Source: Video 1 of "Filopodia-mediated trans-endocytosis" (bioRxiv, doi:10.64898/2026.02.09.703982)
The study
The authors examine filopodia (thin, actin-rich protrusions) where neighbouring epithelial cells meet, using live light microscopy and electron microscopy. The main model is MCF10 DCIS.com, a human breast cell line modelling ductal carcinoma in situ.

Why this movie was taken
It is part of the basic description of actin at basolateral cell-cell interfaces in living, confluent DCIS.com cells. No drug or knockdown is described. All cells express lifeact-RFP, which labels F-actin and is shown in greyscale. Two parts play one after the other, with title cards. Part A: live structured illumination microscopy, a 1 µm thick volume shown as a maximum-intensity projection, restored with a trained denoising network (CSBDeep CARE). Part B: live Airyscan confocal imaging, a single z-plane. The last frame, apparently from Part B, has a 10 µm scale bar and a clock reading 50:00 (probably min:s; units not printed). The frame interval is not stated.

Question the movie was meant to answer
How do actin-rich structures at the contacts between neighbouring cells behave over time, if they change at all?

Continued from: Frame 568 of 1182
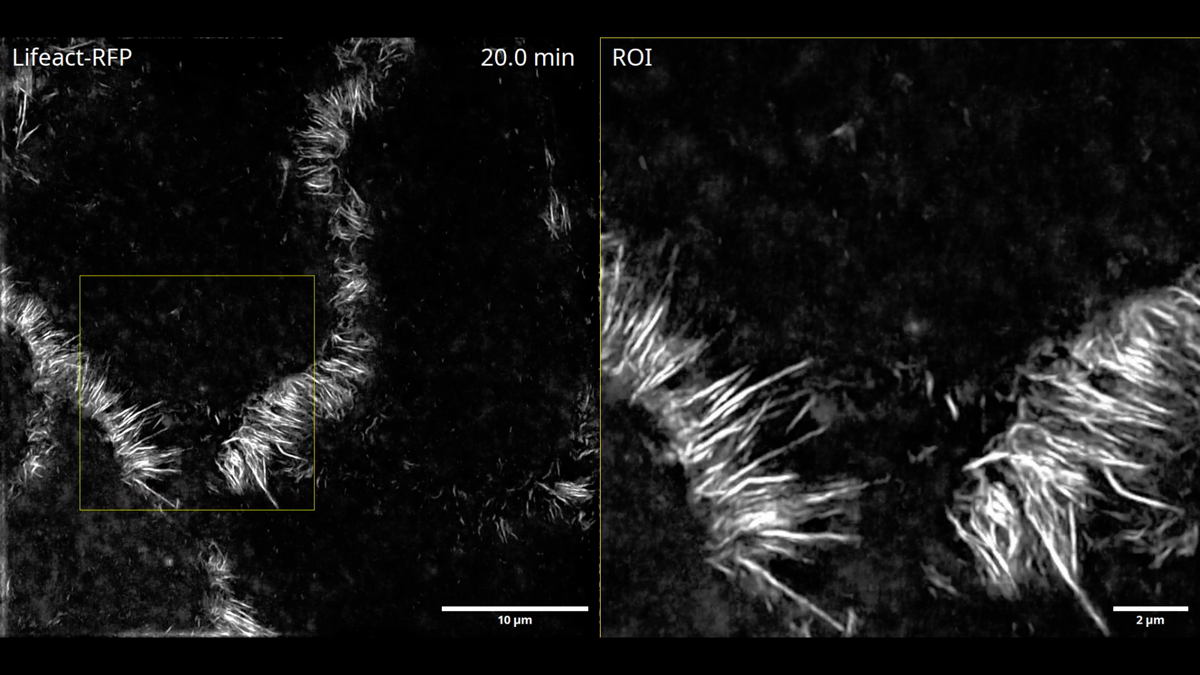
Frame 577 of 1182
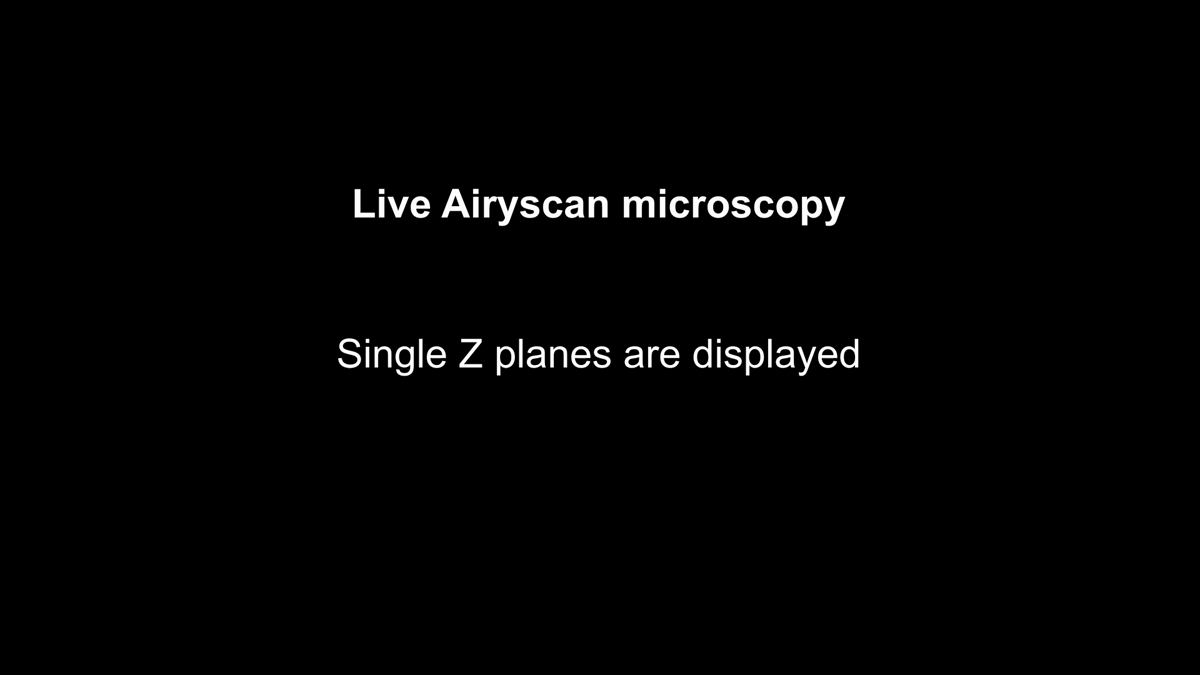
No cells are visible in this interval: the second live SIM sequence has ended and a card introduces live Airyscan imaging, so the empty field says nothing about actin loss. When last seen, at 20 min, the cells still held two dense filopodial arrays separated by an actin-poor gap.

The SIM sequences argue against static actin bridges in these cells. Contacts kept rebuilding bundles within minutes, while whole arrays thickened, thinned or reformed locally. Which cell owns each bundle, and whether opposed filopodia adhere, remains open.

The next sequence can test whether this turnover continues over a longer period, perhaps 50 min, and without SIM reconstruction or the denoising network. A single plane reduces false crossings between bundles at different heights, but a filopodium that tilts out of it will seem to shorten or vanish. Growth or retraction followed along a bundle while its base stays in focus will therefore be the most convincing evidence.

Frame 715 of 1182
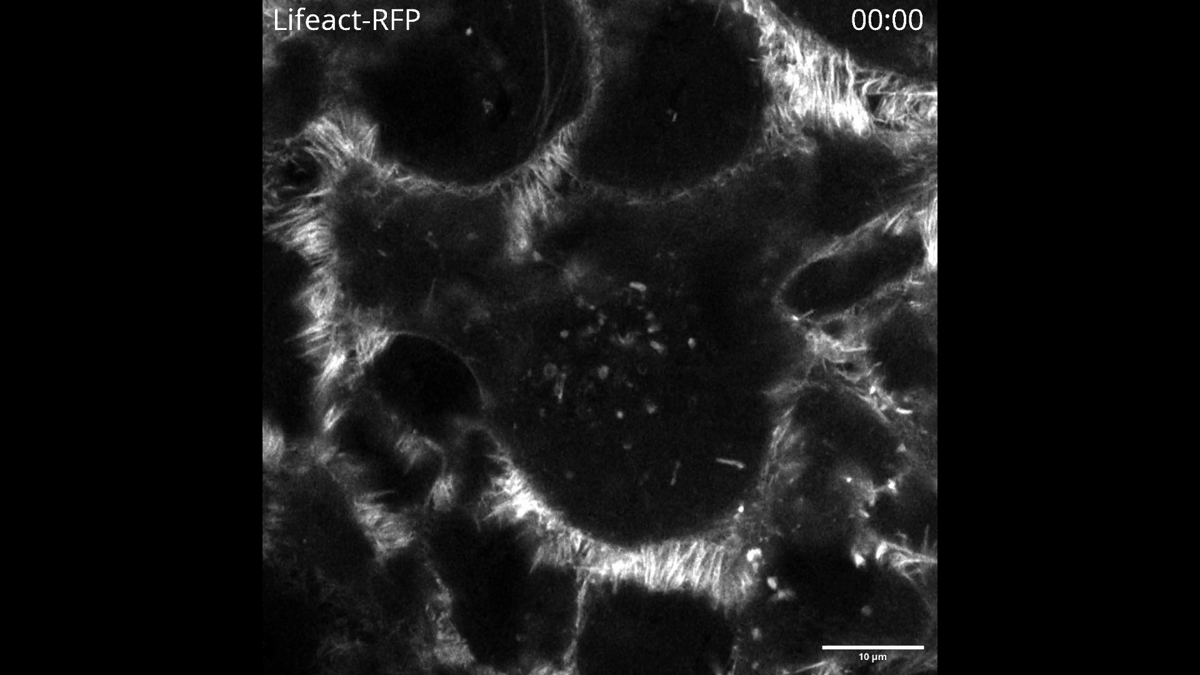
The cells build the same crosswise filopodial arrays in this new field, now seen in a single plane and apparently without the denoising network. The bundles are therefore unlikely to be products of projection or restoration. Along the lower border of the large central cell, bundles about 4-5 µm long stand side by side against a smooth curved edge, repeating the lopsided layout seen earlier.

Actin is again distributed unevenly: the lower, left and upper-right contacts are densely lined, while the border with the cell above carries only fine, short bundles. Local assembly or border tilt could explain this. Where the two upper cells meet the central one, a brush extends several micrometres over or under it.

Long curved bundles in the upper-left cell run roughly along its border, probably a separate, arc-like actin system. Puncta, small rings and short rods in the central cell may be actin-associated vesicles or protrusions cut by the plane. This is time zero, so their turnover is untested.

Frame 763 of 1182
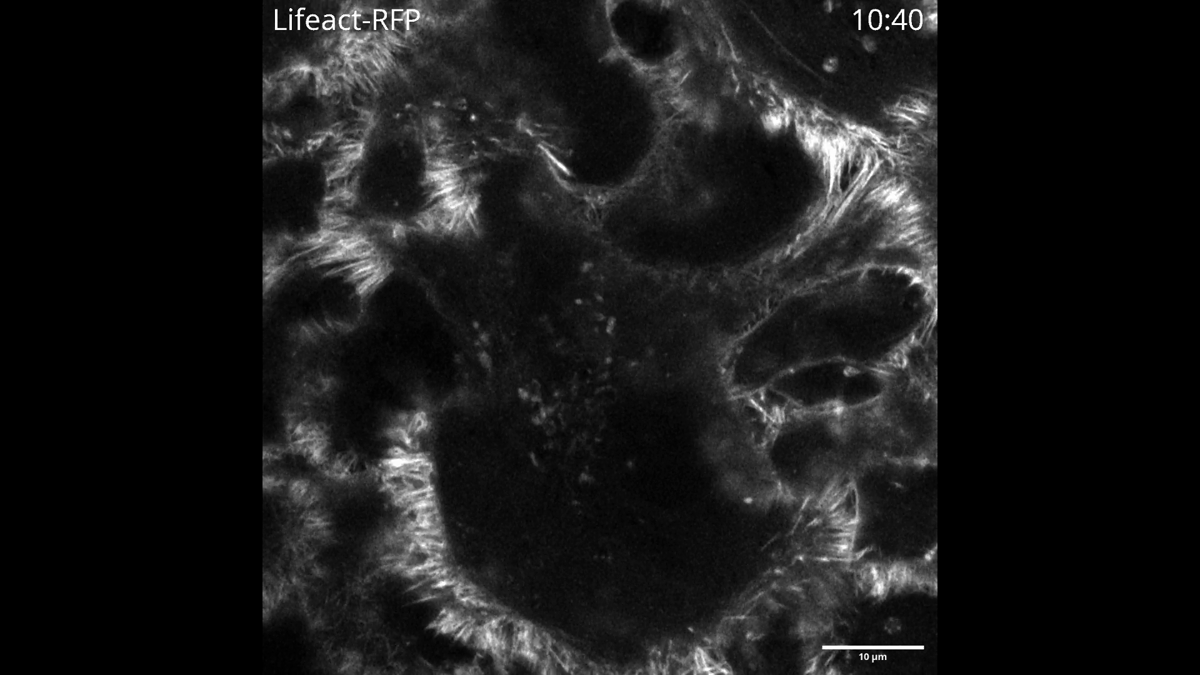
The cells move past one another while rebuilding their filopodial arrays. The central cell's lower edge advances roughly 9 µm in under 11 min. About 4 µm of that is shared by the whole field, as stage drift or collective flow, so the edge gains perhaps 5 µm on neighbours such as the oval cell to its right. Bundles still project outward ahead of the advancing edge, so they are unlikely to be retraction fibres trailing from this cell, though neighbours could own some.

The clearest new assembly is along the central cell's left side, where only a thin actin line ran at first. Bundle clusters gather there by 4-5 min, crowd into a tangled array by 7 min, and form a comb about 5 µm deep against a straightened edge by 9 min. Small neighbouring profiles disappear from the plane meanwhile, so new nucleation probably combines with merging or tilting borders.

The dense lower row becomes looser and more splayed, and the brush between the two upper cells is lost by about 5 min. Turnover therefore continues without SIM, locally and in opposite directions.

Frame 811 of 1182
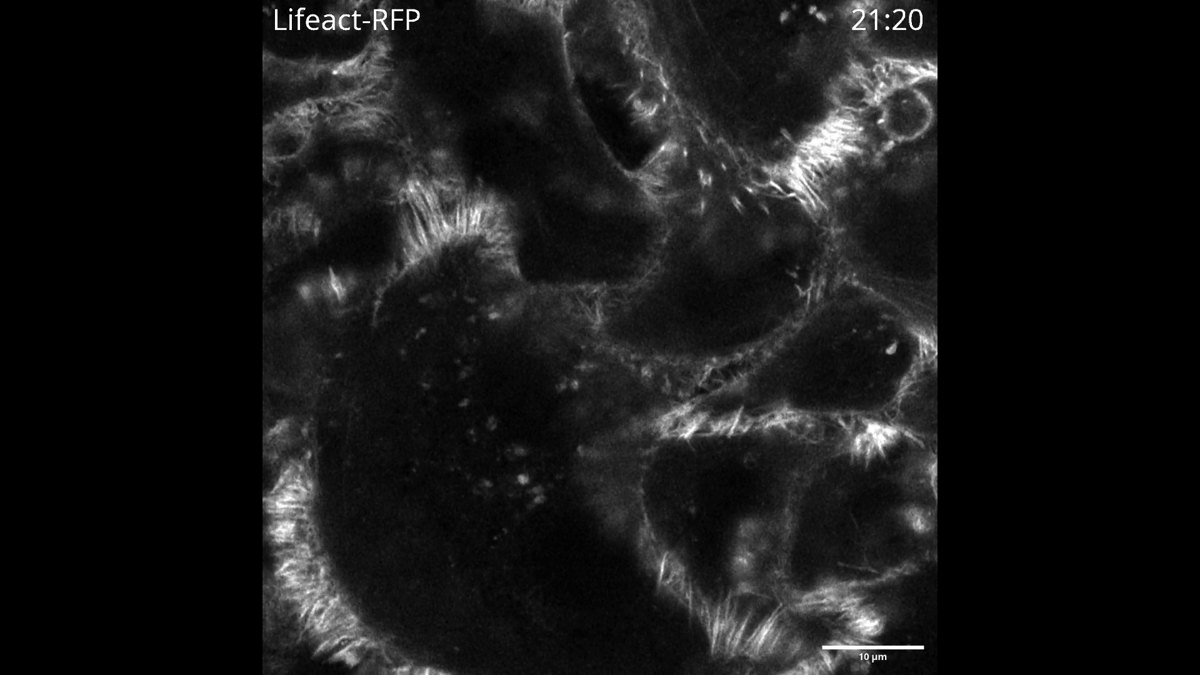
The central cell shifts leftward past its neighbours and moves its filopodial array along its border as it goes. Its left edge moves roughly 10-12 µm, while the oval neighbour on its right shifts about half as far; about 4 µm is common to the whole field. Its lower right-hand border retreats by a similar distance, so this is displacement more than spreading. The comb lengthens upward into a continuous arc by about 14:40, breaks up and thins at its upper end by 18 min, and by 20 min leaves a stretch with few bundles above the still-dense lower part. A fan about 5 µm long then stands on the cell's upper edge by 21:20. Local nucleation probably follows changing contact geometry, although tilt could empty the gap.

At lower right, a small neighbouring profile enlarges into the vacated area and long bundles face the central cell from its smooth edge. Ownership could therefore change there. Its border with the cell above gains a bright row by 20 min, so new arrays also form away from the advancing edge.

The central puncta and rings persist, cluster near 14:40, then scatter. This favours vesicles over cut protrusions, though whether actin coats them or RFP accumulates inside remains unclear.

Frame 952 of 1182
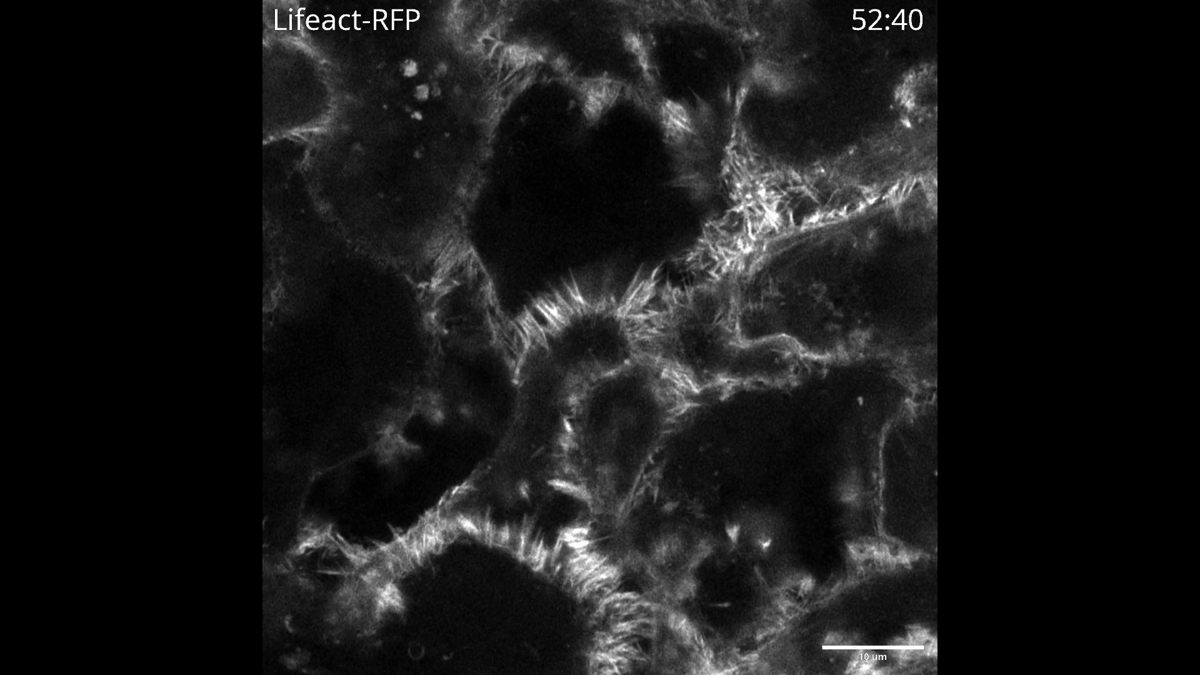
Neighbour rearrangement now redraws the contacts themselves, and filopodial arrays reform wherever borders end up. The whole field also slides about 9-10 µm leftward, by drift or collective flow, which carries the central cell's left comb out of view by 26:40; that loss is not disassembly. The fan on this cell's upper edge compacts into a tight block by 26:40, stretches into a thinner brush by 32 min and largely disappears by 37 min. The wedge-shaped upper cell replaces its splayed brush with a downward-pointing comb by 32 min as the actin-poor cell below it expands and rounds.

New assembly builds below and beside that expanding cell. Bundles gather where several cells meet by 32 min and form a crown around an oval neighbour's end by 42 min; by 52:40 a row about 4-5 µm long points toward the actin-poor cell. Its right-hand border, sparse at 37 min, gains a dense criss-crossed meshwork. Local nucleation probably tracks changing contact geometry, although cells rising or sinking through this plane could reveal existing bundles.

Another smooth, convex cell edge at lower left carries outward-facing bundles by 50 min, repeating the lopsided layout.

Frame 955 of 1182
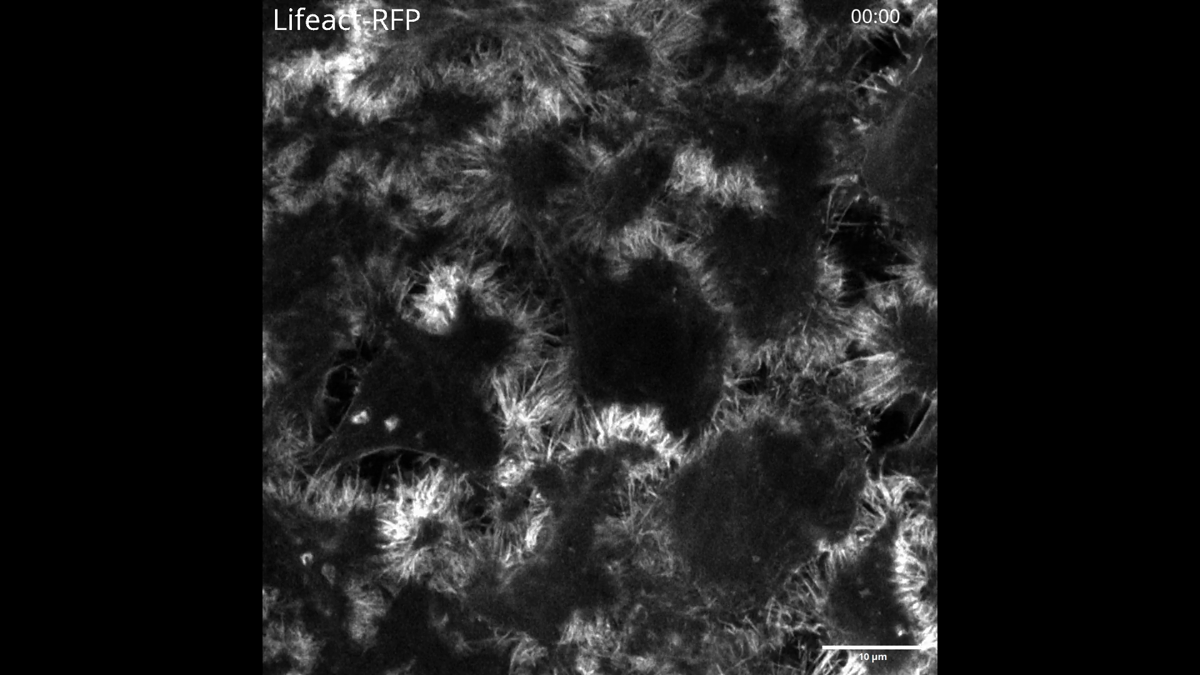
The cells in this second Airyscan field surround themselves with broader filopodial fringes than before. The clock has restarted at 00:00, so this is a different field and not a burst of assembly. Bundles about 4-5 µm long ring much of the central cell, and on its left a fringe roughly 6 µm deep ends near a thin, smooth actin line, repeating the lopsided layout. This plane may simply cut more steeply sloping or overlapping membranes, so the extra width need not mean more nucleation.

Just left of the central cell's lower corner, bundles radiate from a bright focus like a star, perhaps a shared anchoring site or a protrusion crossed near its tip. Sharply bounded pockets at the left and right contacts are bordered or crossed by thin bundles. The clearest of them is darker than the diffuse lifeact signal inside neighbouring cells, so these are probably intercellular spaces, which would leave filopodia room to move; lifeact alone cannot prove that they hold no cytoplasm.

The 50:00 end time probably belongs to this sequence. Turnover here is still untested.

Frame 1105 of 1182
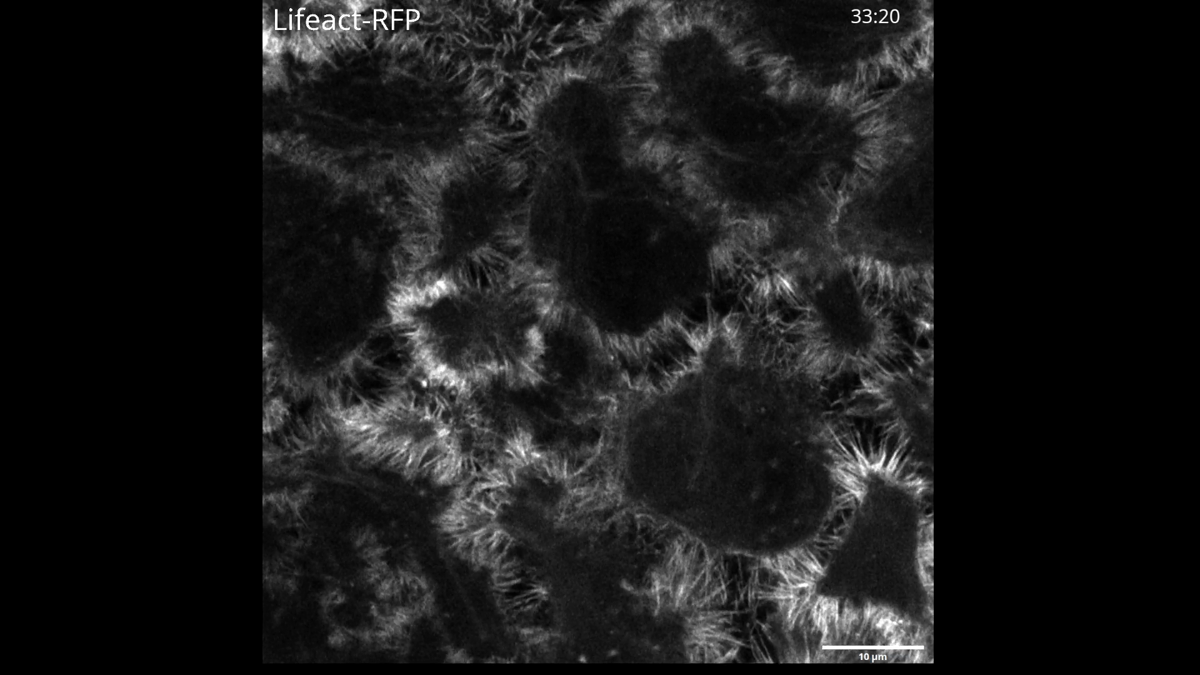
Turnover here combines with cells rising, sinking or sliding through the plane, so a loss or gain of bundles is not always assembly. A bright tuft upper left of the central cell opens by 2 min into a small ring of bundles around an actin-poor core, widens steadily to about 12-15 µm by 6-7 min, closes over the dark pocket beside it by 9 min and has merged into neighbouring arrays by 11 min. A rounded, filopodia-covered cell end crossing the plane would explain this better than sudden nucleation. A second ring stands nearby at 32-33 min.

The fringe on the central cell's left narrows to a band of short bundles by 6-11 min and is almost bare by 17 min, before a fine comb returns on part of that border.

Below, bundles line both sides of a spindle-shaped profile from 11 min, which gives way to several stars by 28 min. This favours my protrusion reading of stars over anchoring sites.

Gaps darker than cytoplasm also open and close along the right-hand contacts. They shrink by 10 min, reach roughly 50 µm² at 21-23 min with bundles along and across their rims, and nearly close by 33 min as bundle-fringed profiles move in. This supports real intercellular spaces where opposed filopodia could meet.

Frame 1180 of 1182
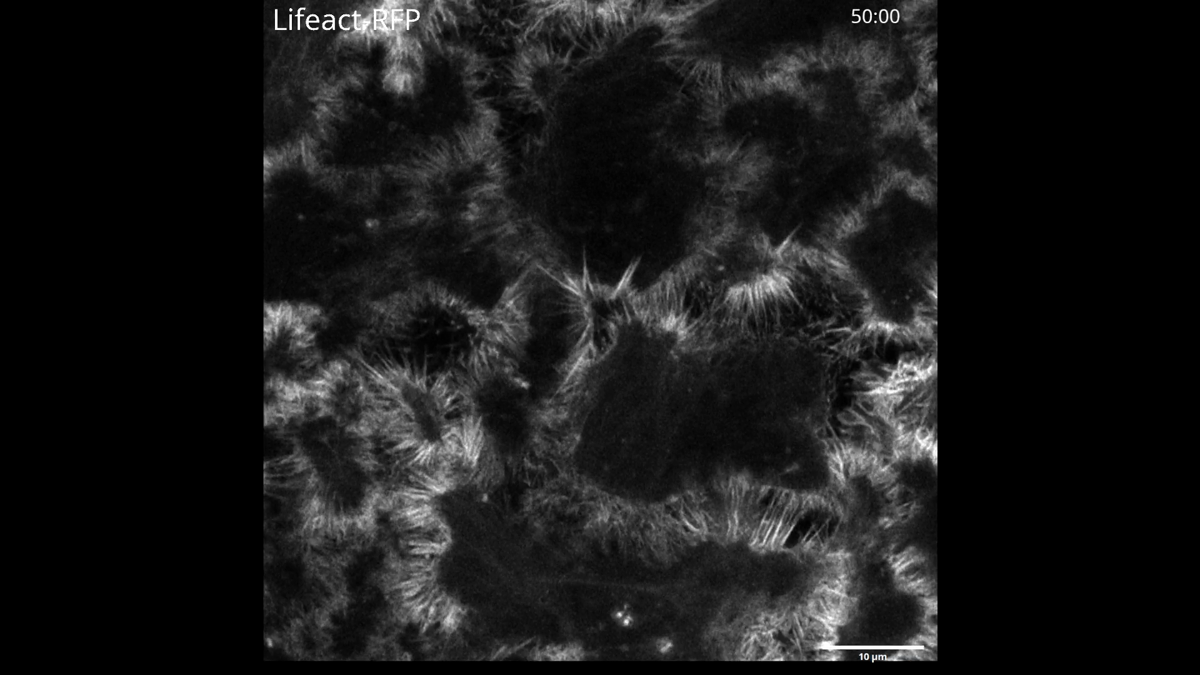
The cells open, narrow and briefly reopen an apparent intercellular space while keeping filopodia along its rim. Right of the large lower cell, a gap much darker than cytoplasm widens to roughly 9 µm by 38:40. The right-hand neighbour already reaches long bundles into it at 37-39 min and lines it with a dense comb by 41 min, while the large cell's side carries mostly sparse, short protrusions. Bundle-fringed cell profiles fill its lower part from about 42:40; it widens again at 48 min, and by 50 min long, wavy bundles enter a small remnant. Filopodia may help reapproach or reseal neighbours, but cells shifting through the plane could also change the gap.

Below the large cell, ragged bundles form a crosswise row by 37-39 min that is more evenly parallel from 42 min, and by 50 min some appear to span 5-6 µm to the cell beneath. The array lasts, though individual bundles cannot be followed, so attachment remains unproven. Tapered spikes about 5 µm long also emerge over the upper cell by 47-50 min.

The contacts thus stay richly lined yet continually reorganised to the end, with cell movement and local actin turnover both probably contributing.

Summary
Confluent DCIS.com cells line their basolateral contacts with dense crosswise arrays of thin F-actin bundles, several micrometres long. From other work, such bundles are probably filopodia, balanced between tip elongation, fascin crosslinking, retrograde flow and disassembly; lifeact-RFP reports only the actin.

In the first SIM field, the cells rearranged bundles within 1-2 min, and by 28 min one continuous array had thinned to patches: its signal halved while the whole field lost only about a tenth. In the second, flanking arrays overlapped near 10.5-11 and 14.5-16 min, then stood about 2 µm apart at 18-20 min, both still dense.

In the first Airyscan field, cells moved past one another: the central cell's lower edge advanced about 9 µm within 11 min, of which about 4 µm was shared by the whole field, and a comb formed on its left side by 9 min. Arrays later reformed along changing borders, to beyond 52 min. In the second, apparent intercellular gaps opened and closed: one was widest at 21-23 min and nearly closed by 33 min, and another widened to about 9 µm by 38:40, narrowed, reopened at 48 min and was a remnant at 50:00. Rings of bundles that widened and dissolved, in a SIM and an Airyscan field, suggest rounded cell ends crossing the slice. Local actin turnover and cell movement probably both drive this remodelling.

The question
The structures are dynamic. Individual bundles change over about a minute or two: in both SIM fields the fine bundle pattern has almost lost its resemblance to itself after 2-4 min. Arrays persist, thin, splay, realign or reform over minutes to tens of minutes, and differently at neighbouring contacts. Frames 151-331 and 331-568 show this best; frames 715-952 and 955-1180 show it in single planes over longer periods, alongside cell movement.

The movie clearly answers whether they change, but only partly how. Crowded bundles could rarely be followed, so growth, retraction, pivoting and movement through the slice remain hard to separate. A shared actin label cannot show who owns a bundle or whether opposed filopodia adhere.

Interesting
1. Many arrays are lopsided, rooted at a smooth, often convex cell edge and ragged at the other end (frames 568, 811). One neighbour may dominate protrusion, perhaps because of curvature or tension. The pattern is clear; ownership is uncertain. Mixing lifeact-RFP and lifeact-GFP cells, with membrane labels, would test it.

2. Contacts in one field gain and lose arrays in opposite directions (frames 331-442, 568), suggesting local control of nucleation or anchoring. In the second SIM field, one contact roughly doubled its signal by 7.5 min while another lost more than half. I am moderately confident, since uniform bleaching cannot explain this but tilt or focus might. Fast volumetric imaging with tagged MYO10, formins and E-cadherin, plus local optogenetic Rac or Cdc42 activation, would test it.

3. Filopodia line and cross gaps darker than cytoplasm, and the gaps repeatedly open and close (frames 955-1180). Filopodia might help cells reapproach or reseal. I am fairly confident that the spaces are real, but not of this function, since cells moving through the plane could also fill a gap. Fluorescent dextran in the medium and correlative electron microscopy would test the spaces; fascin or MYO10 depletion, with gap closure timed, would test the function.

